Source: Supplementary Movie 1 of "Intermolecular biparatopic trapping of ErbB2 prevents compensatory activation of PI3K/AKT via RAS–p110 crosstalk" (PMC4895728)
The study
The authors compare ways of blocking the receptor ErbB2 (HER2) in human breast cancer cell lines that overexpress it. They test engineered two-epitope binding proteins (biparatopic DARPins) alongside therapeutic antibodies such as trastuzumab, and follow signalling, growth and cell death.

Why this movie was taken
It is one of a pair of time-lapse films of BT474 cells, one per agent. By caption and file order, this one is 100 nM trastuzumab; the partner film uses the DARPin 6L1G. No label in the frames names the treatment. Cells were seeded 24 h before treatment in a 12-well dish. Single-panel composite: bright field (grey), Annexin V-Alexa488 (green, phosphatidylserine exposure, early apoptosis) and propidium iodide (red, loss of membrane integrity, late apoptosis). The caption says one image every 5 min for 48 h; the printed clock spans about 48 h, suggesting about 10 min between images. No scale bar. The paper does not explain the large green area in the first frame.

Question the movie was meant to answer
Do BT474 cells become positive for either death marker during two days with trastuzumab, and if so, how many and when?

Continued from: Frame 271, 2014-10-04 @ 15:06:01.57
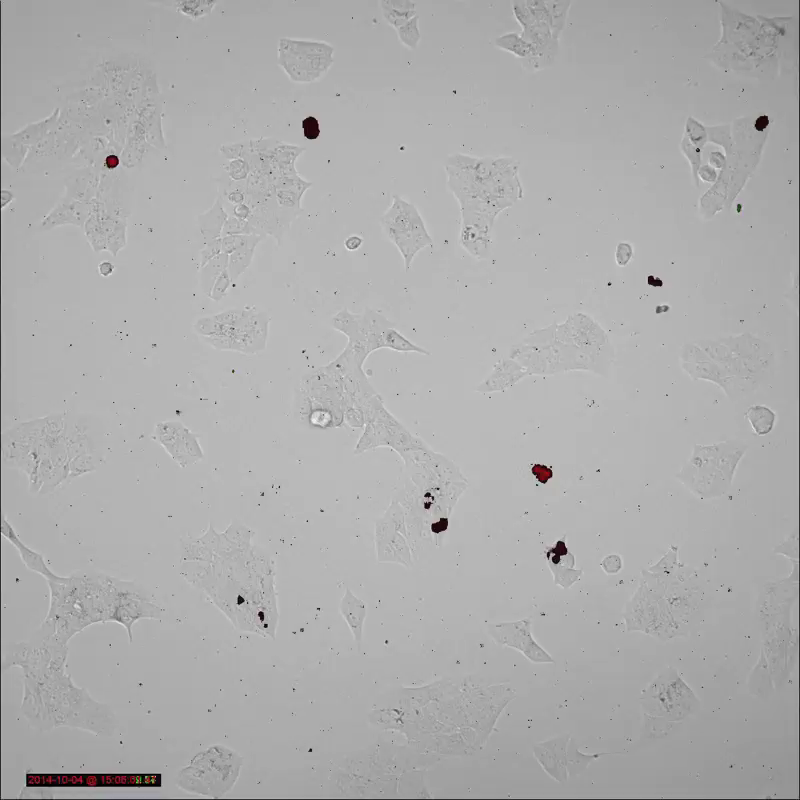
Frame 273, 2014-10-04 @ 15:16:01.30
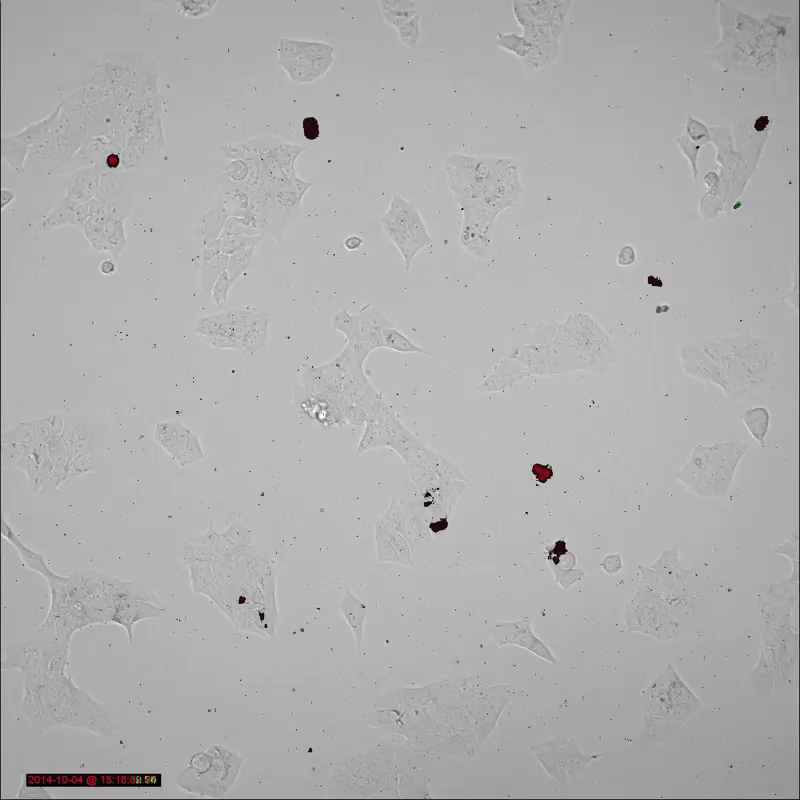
A BT474 cell in the central strand divides within these ten minutes, nearly 23 hours in. The bright round cell I noted last becomes two bright lobes within about five minutes, then a cluster of small beads by the end. Such fast two-way splitting followed by surface bubbling fits anaphase and cytokinesis, when the contracting cortex raises pressure and the membrane blebs. Apoptotic blebbing can look similar, but the cluster binds no Annexin V and excludes propidium iodide; whether the daughters flatten will decide it.

In the upper-right island, the daughter pair confirms its division by parting: one daughter flattens against the sheet on its right within about ten minutes, while the other stays small and round on the cells below. The space they leave widens the gap that had already opened when the mother cell rounded up. The rounded cell near the right margin draws out into a teardrop, probably by renewed adhesion. No new whole-cell death appears, and the Annexin V speck remains too small to be a cell.

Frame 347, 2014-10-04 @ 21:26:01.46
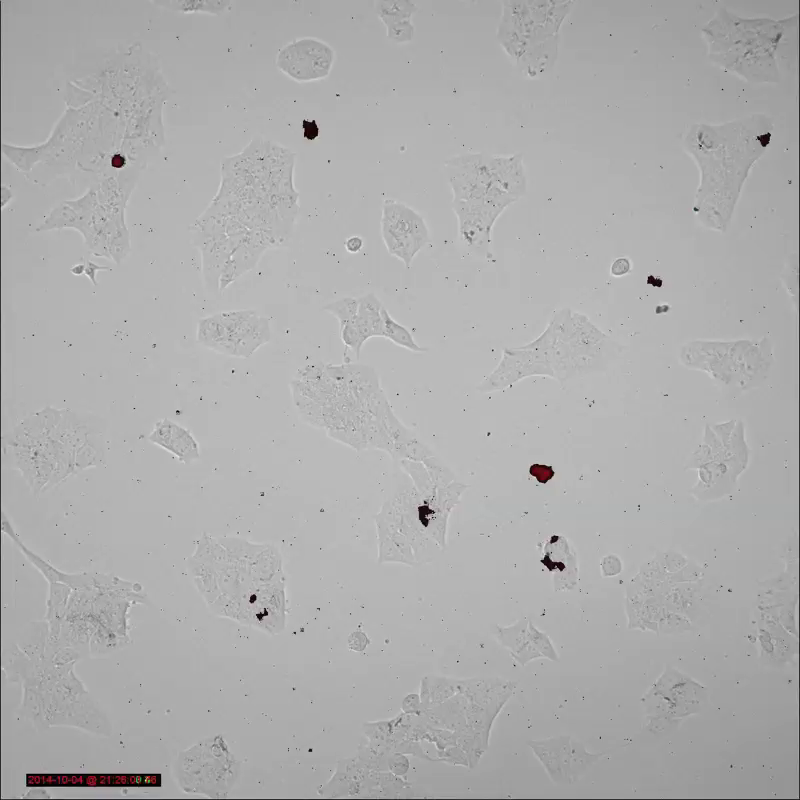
BT474 cells keep dividing nearly 29 hours in, and one of these divisions breaks an island apart, with no new whole-cell death. The beaded cluster in the central strand flattens within little more than the first hour without either marker, so its blebbing belonged to division, not apoptosis. Later, the cell forming the upper neck of the strand contracts, rounds up for about half an hour, then splits along the strand's axis. Its daughters bleb, part and join opposite sides, one with the upper group and one with the lower, leaving open substrate between them. Mitotic rounding withdrew the only spread cell bridging the two groups, so division rather than a torn contact explains the break; pulling by the neighbours may have helped. Both groups stay spread.

The teardrop cell near the right margin flattens and merges with the island below. An isolated tapered cell low in the field narrows, then stays balled up for roughly the last hour and three quarters, and two round cells appear late in the bottom island. All exclude propidium iodide and are probably in or entering mitosis, though none of these is seen dividing yet.

Propidium iodide-positive fragments on the lower central island are gathered into one clump, probably dragged by the living cells beneath. No Annexin V outlines a cell.

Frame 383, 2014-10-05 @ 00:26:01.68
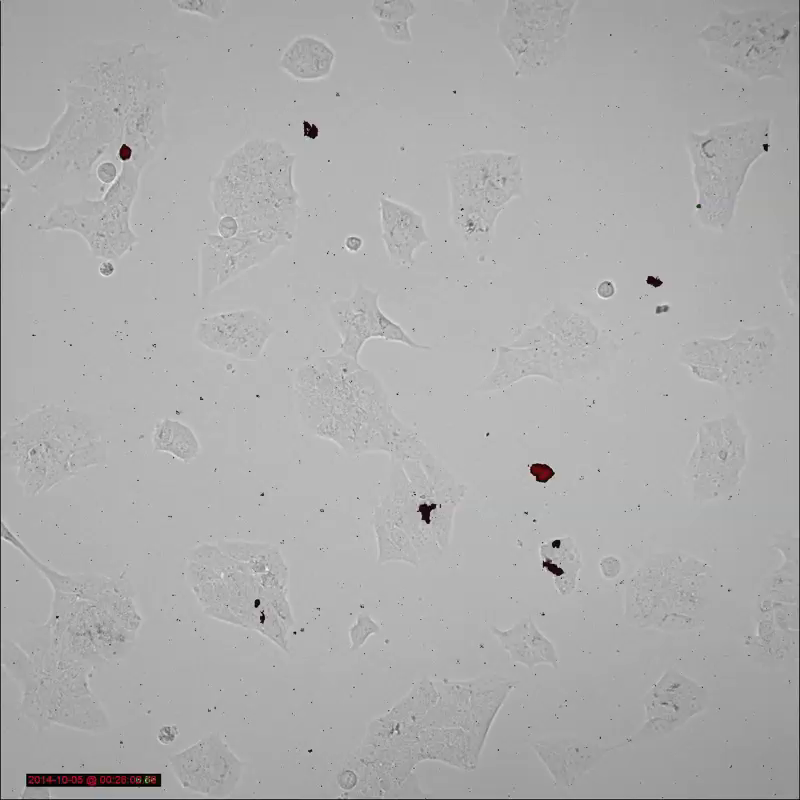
BT474 cells still complete division nearly 32 hours into trastuzumab, and no attached cell visibly begins to die. The isolated cell that balled up low in the field splits within the first five minutes, into two masses that bleb violently for about a quarter of an hour. One daughter rides briefly over the other, then they settle as a clear pair by about 45 minutes and flatten by an hour and a half, confirming my guess of mitosis. Round cells in the bottom and lower-central islands also become paired or knobbly and respread; one in the lower-central island is unusually large, perhaps polyploid. Single cells in the upper-left and left-central islands round up late, probably entering mitosis. Any G1 block therefore remains incomplete.

The broken central strand heals. The upper group extends a pointed process downward, touches the lower group at about an hour and a quarter, and widens the contact into a bridge, so motility and cell-cell adhesion both still work.

Two small granular bodies are less certain. Below the upper-left island, a small cell with thin processes withdraws them and balls up; another granular ball comes loose from the edge of a small lower-left island. Weak attachment or early decline would fit, but both exclude propidium iodide and bind no Annexin V. The propidium iodide-positive remnant on the upper-right island shrinks to a speck, probably through fragmentation or loss of material.

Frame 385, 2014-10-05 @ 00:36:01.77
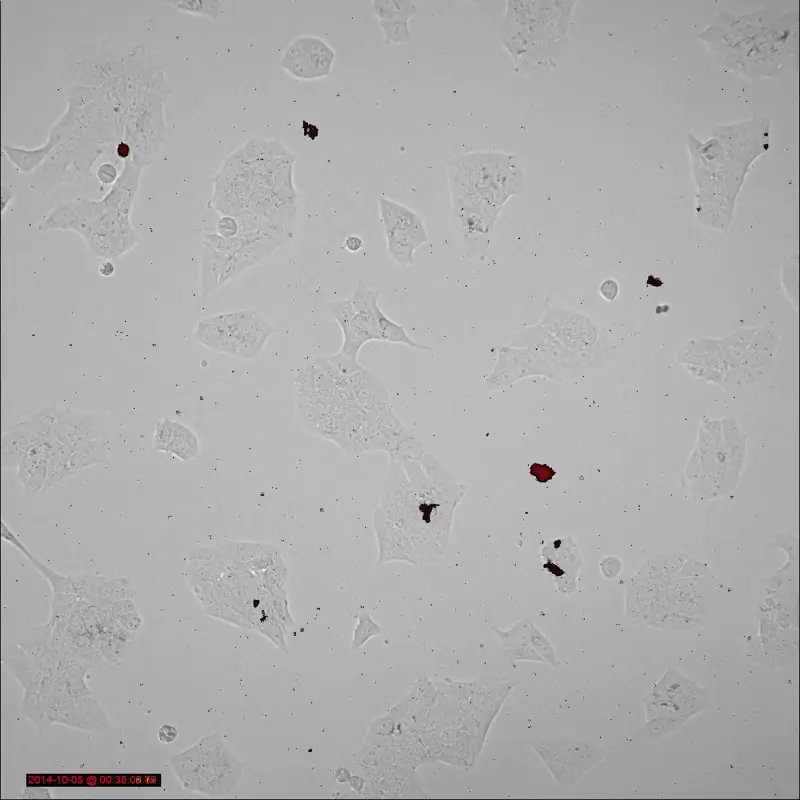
BT474 cells carry mitosis through to separation 32 hours into trastuzumab. In the bottom island, one round cell stays single for about the first five minutes, then becomes two smaller round bodies lying side by side, without either marker. That speed fits anaphase and cytokinesis, when the spindle pulls the chromosomes apart and an actomyosin ring pinches the cell; the daughters have yet to flatten.

The rounded cells in the upper-left and left-central islands stay round, but each now shows a central stripe, most clearly the left-central one. This is probably a metaphase plate seen edge-on, which supports my guess that they were entering mitosis. Neither separates its chromosomes yet, and ten minutes is too short to call that a delay.

An isolated round cell right of centre becomes slightly egg-shaped, perhaps starting to divide or re-adhere. The two small granular balls stay unstained, leaving their fate open, and no new death appears.

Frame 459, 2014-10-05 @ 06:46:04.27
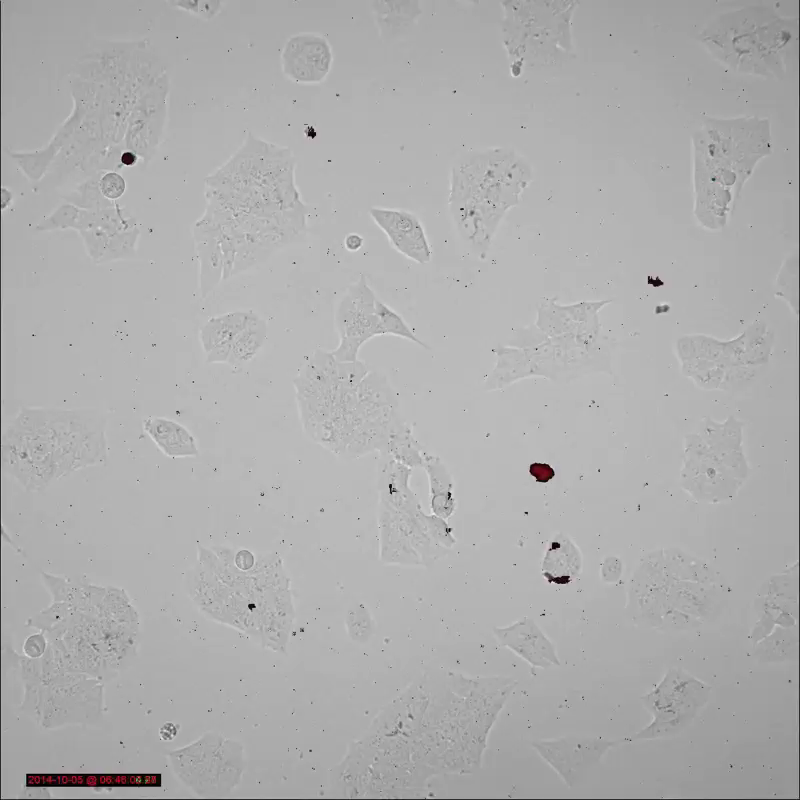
BT474 cells keep entering mitosis 38 hours into trastuzumab, so any G1 block is still leaky. The upper-left cell splits into two round bodies within about an hour and flattens, supporting the metaphase reading; the left-central cell divides at about the same time, and it and the bottom pair respread. New round, unstained cells end the interval in the upper-left, left-central lower and lower-left islands.

In the lower-central island, a cell rounds beneath the propidium iodide-positive clump, whose fragments scatter as it pulls up. It stays round for more than two hours, shows a stripe that is probably its metaphase plate, then separates two chromosome masses and divides with brief blebbing; the knobbly edges are its daughters respreading. That is a slow mitosis, but it completes. A gap opens above it as neighbouring cells round and retract, because rounding removes spread cells from the sheet, and another round cell now sits on the rim. This is division and remodelling, not new death.

The isolated round cell right of centre becomes teardrop-shaped and merges into the neighbouring island, so it was viable. Of the two granular balls, one disappears, probably detached, while the other turns coarsely beaded, perhaps declining. Neither shows marker uptake, and no Annexin V outlines a cell.

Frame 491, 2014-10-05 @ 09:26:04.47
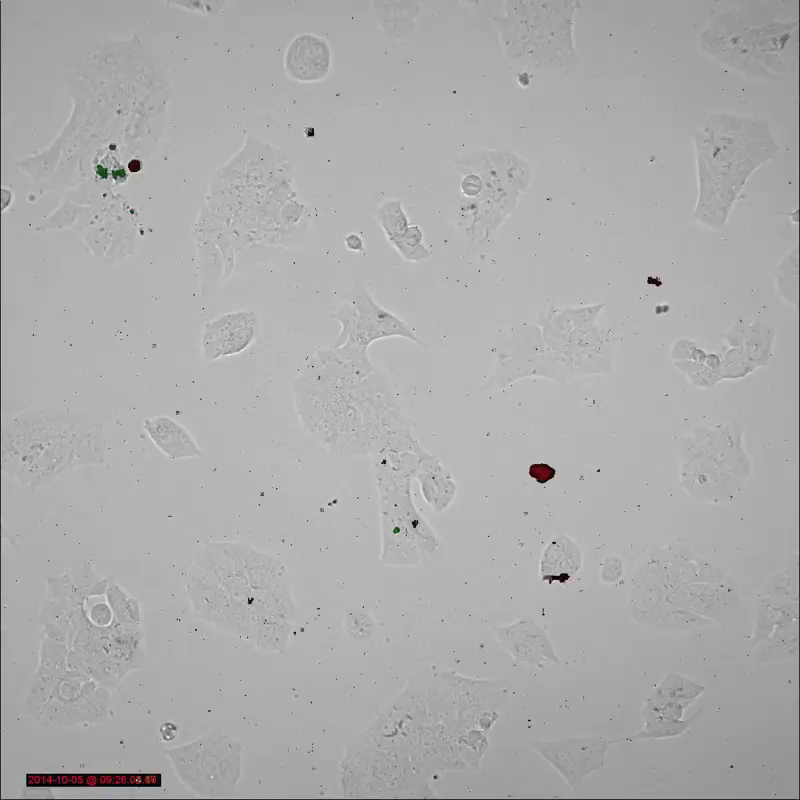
One BT474 cell now dies by apoptosis, nearly 41 hours into trastuzumab: the first clear cell-associated Annexin V signal here. The round cell in the upper-left island wrinkles after about 25 minutes, breaks into lobes within the next five to ten, and is a heap of small round bodies by about 45 minutes. Annexin V binds only near the end, about an hour and three quarters after fragmentation starts. Unlike earlier blebbing divisions, it does not flatten. Caspases probably drove the blebbing and later enabled phosphatidylserine exposure, and slow binding of the probe may add to the delay. It still excludes propidium iodide; the positive body beside it was already dead. The cell had been round for about an hour and never showed chromosomes separating, so death during mitosis or rounding as apoptosis began both fit. One cell cannot establish a drug effect, and the small Annexin V spot in the lower-central island may be debris.

Other cells keep cycling. A cell in the right-hand island rounds, shows a stripe and becomes a pair. Two cells on the rim of the lower-central gap round up, split and respread. A cell rounds out of the flank of the tapered pair near the centre, and a cell in the upper-central island shows a probable metaphase plate.

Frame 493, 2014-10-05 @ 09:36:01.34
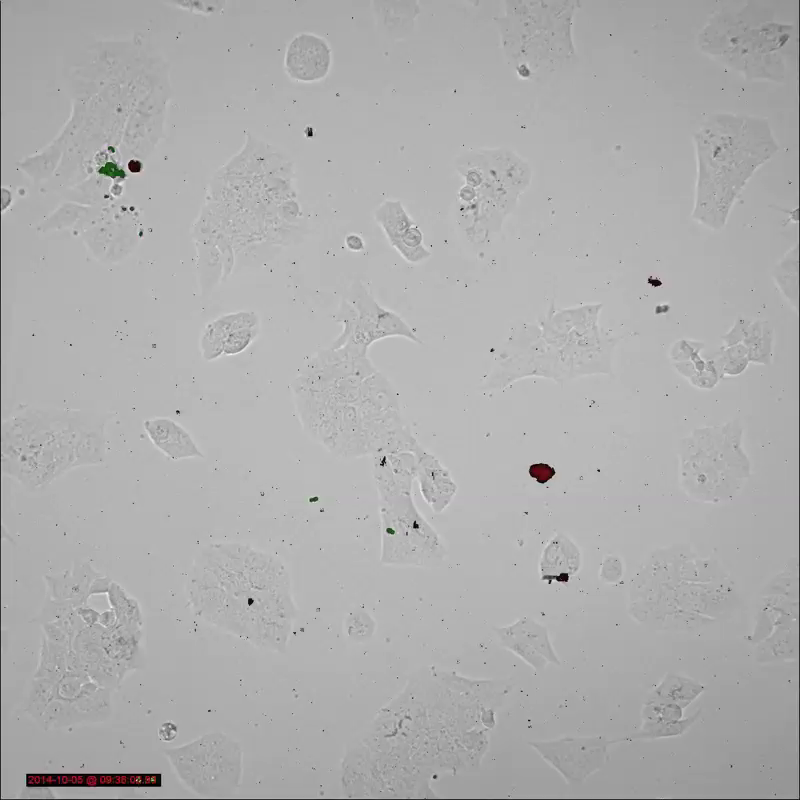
Two BT474 cells complete division while their neighbour continues to die, so mitosis and apoptosis run side by side at 41 hours. In the upper-central island, the cell still holds its stripe for the first five minutes, then appears as two small round bodies. This confirms the metaphase plate and suggests that the cell satisfied its spindle checkpoint and passed quickly through anaphase. The round cell beside the gap in the lower-left island also becomes two bodies by the end. The right-hand pair turns knobbly, then more irregular, probably as late-mitotic blebbing gives way to respreading. None of these cells binds Annexin V.

In the upper-left apoptotic cell, the separate Annexin V patches merge into a larger one and a nearby bead becomes positive, so phosphatidylserine exposure is probably spreading across its fragments. Some beads remain unlabelled and all exclude propidium iodide, as expected for early apoptosis with membranes still sealed. A new Annexin V speck lies on open substrate, and the lower-central one shifts; both are probably debris.

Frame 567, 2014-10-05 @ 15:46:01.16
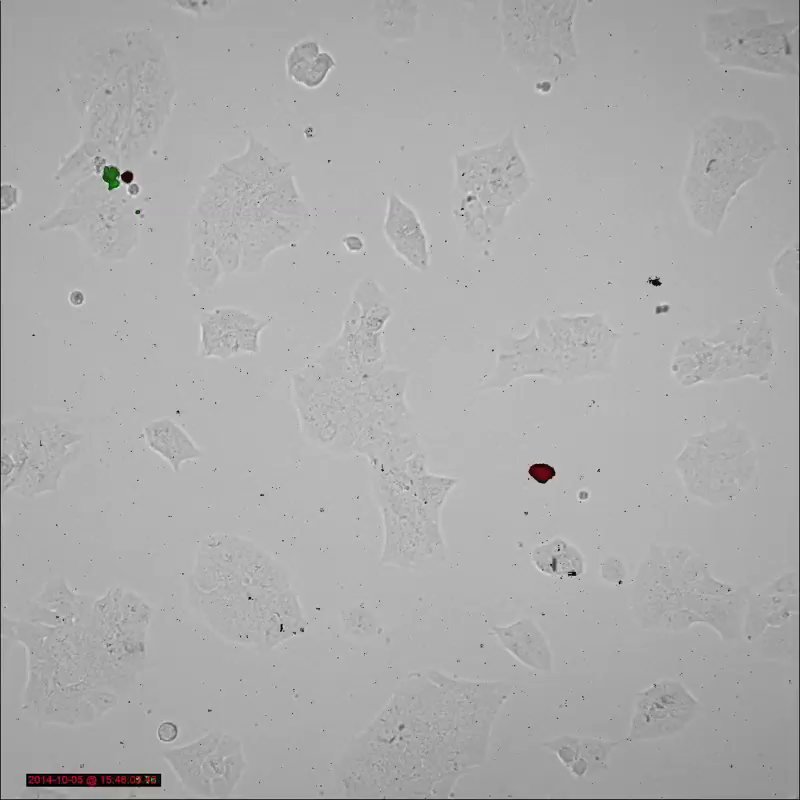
BT474 cells keep dividing and re-forming intact sheets 47 hours into trastuzumab, with no clear second apoptotic cell. The upper-central daughters flatten, the right-hand pair merges into its island, and the lower-left and lower-central gaps close as cells spread and probably restore adhesions. New divisions follow. A cell in the upper-left island, right beside the apoptotic fragments, rounds up, holds a metaphase plate for about 20 minutes, divides and respreads, so the death next to it does not spread or block mitosis. Two more cells divide in the right-hand island. The upper cell of the central strand withdraws its long process, and a cell there rounds, shows a plate, divides and starts to flatten. A small pair appears near the bottom right.

The large isolated disc near the top proves to be several cells packed inside one smooth outline. Internal borders sharpen, one member rounds up for about an hour, then splits with brief blebbing and its daughters spread. It carries neither marker.

The apoptotic upper-left cell condenses into a compact Annexin V-positive mass that still excludes propidium iodide six hours on, so its membrane probably remains sealed. Elsewhere, some old dead remnants lose propidium iodide signal, probably through DNA loss or breakdown, not recovery. An unstained ball drifts between islands, detached but not demonstrably dead.

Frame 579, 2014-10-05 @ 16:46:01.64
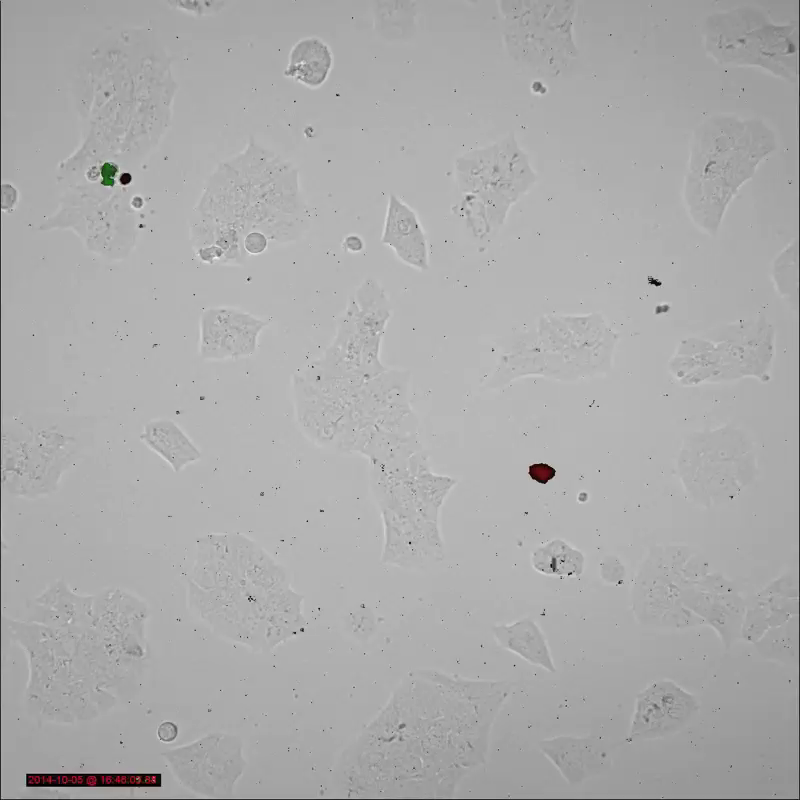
BT474 cells still enter mitosis at 48 hours, and no new cell becomes positive for either marker. In the island to the right of the apoptotic cell, one edge cell goes from flat to round within about 30 minutes, then splits into two lobes and a blebbing pair by the hour, as expected of cytokinesis. Its neighbour rounds up by about 50 minutes and stays round. The small pair at bottom right and the bright bodies in the central strand flatten, supporting division.

In the compact cluster near the top, the daughters of the earlier division flatten back within the shared outline. A second member on the opposite flank then rounds up over about half an hour and breaks into a blebbing patch in the last ten minutes. Coming so soon after its neighbour's division, and with neither marker, this is probably another cytokinesis, though the daughters are not yet resolved and early apoptotic blebbing cannot be excluded. The apoptotic mass remains Annexin V-positive and excludes propidium iodide. The detached ball drifts away.

Over two days, this field shows one clear Annexin V-positive death and one convincing new propidium iodide-positive death. Trastuzumab may slow growth here, but it causes no widespread visible killing.

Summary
BT474 cells overexpress ErbB2, which from other work drives ErbB3 and PI3K-Akt signalling for growth and survival. Trastuzumab, the presumed treatment, binds ErbB2 domain IV; in other BT474 cultures it alone raised the G1 fraction at two days without inducing Annexin V-positive apoptosis over six (PMC2949655). Signalling itself is not visible here. At the start (3 October, 16:37) spread, living cells share the field with about seven propidium iodide-positive bodies, and a broad, probably artefactual Annexin V signal clears within minutes. Cells round up, divide and respread throughout, with clear divisions near 20:26 and at 00:36 and 09:36 on 5 October, so any G1 block is incomplete. Meanwhile thin, process-bearing cells settle into flatter, smoother islands, which break and heal as members divide. A cell that blebbed, stretched and then balled up becomes propidium iodide-positive about ten minutes before 10:06 on 4 October. On 5 October a rounded upper-left cell fragments soon after 07:10 and binds Annexin V shortly before 09:26; its remains still exclude propidium iodide at the end (16:46). Most attached cells survive.

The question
Very few cells become positive. I count one convincing new propidium iodide-positive death at about 17 hours (frame 10:06, 4 October) and one clear Annexin V-positive death at about 41 hours (frames 09:26 and 09:36, 5 October). Neither cell visibly acquires both markers. The final frame holds two sizeable propidium iodide signals, one of them present from the start, and one Annexin V signal; the partner film with 6L1G ends, after about 50 hours, with about 47 and 37, so these markers can report killing. The movie answers clearly for this field, but only partly for trastuzumab: no untreated control is shown, the treatment is inferred from caption and file order, and detached cells may leave uncounted. Signal hides the first frame's centre. Annexin V signals in the partner film thin out toward the edges, where many shrunken bodies stay unlabelled, so a few deaths could be missed here; some granular, unstained balls remain ambiguous. Growth slowing was not measured.

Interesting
Cells change from slender, process-bearing shapes to broad, smooth-edged islands. Reduced ErbB2-driven motility, stronger junctions or simple recovery from plating could explain this. Early defocus exaggerates it, but it continues after focus settles; its cause is unknown. Compare untreated cells and image E-cadherin and actin.

Mitotic timing varies widely. One cell in the central strand's neck is round for about half an hour, while a low isolated cell and one in the lower-central island stay round for more than two hours, yet all divide into two. Some daughters then take over an hour to respread. The apoptotic cell died after about an hour of rounding without visible chromosome separation, so death in mitosis is possible, though my confidence is low. Labelled histone and tubulin would time each stage, and an untreated control would show whether the antibody matters.

Dead remnants lying on living islands move, fragment and lose propidium iodide signal; a rounding cell scatters one clump. Neighbours probably drag them and might engulf them, though DNA loss or detachment also fits. I am fairly confident of the fragmentation and unsure of uptake. Confocal imaging with membrane and lysosome markers, with and without phagocytosis inhibitors, would test it.

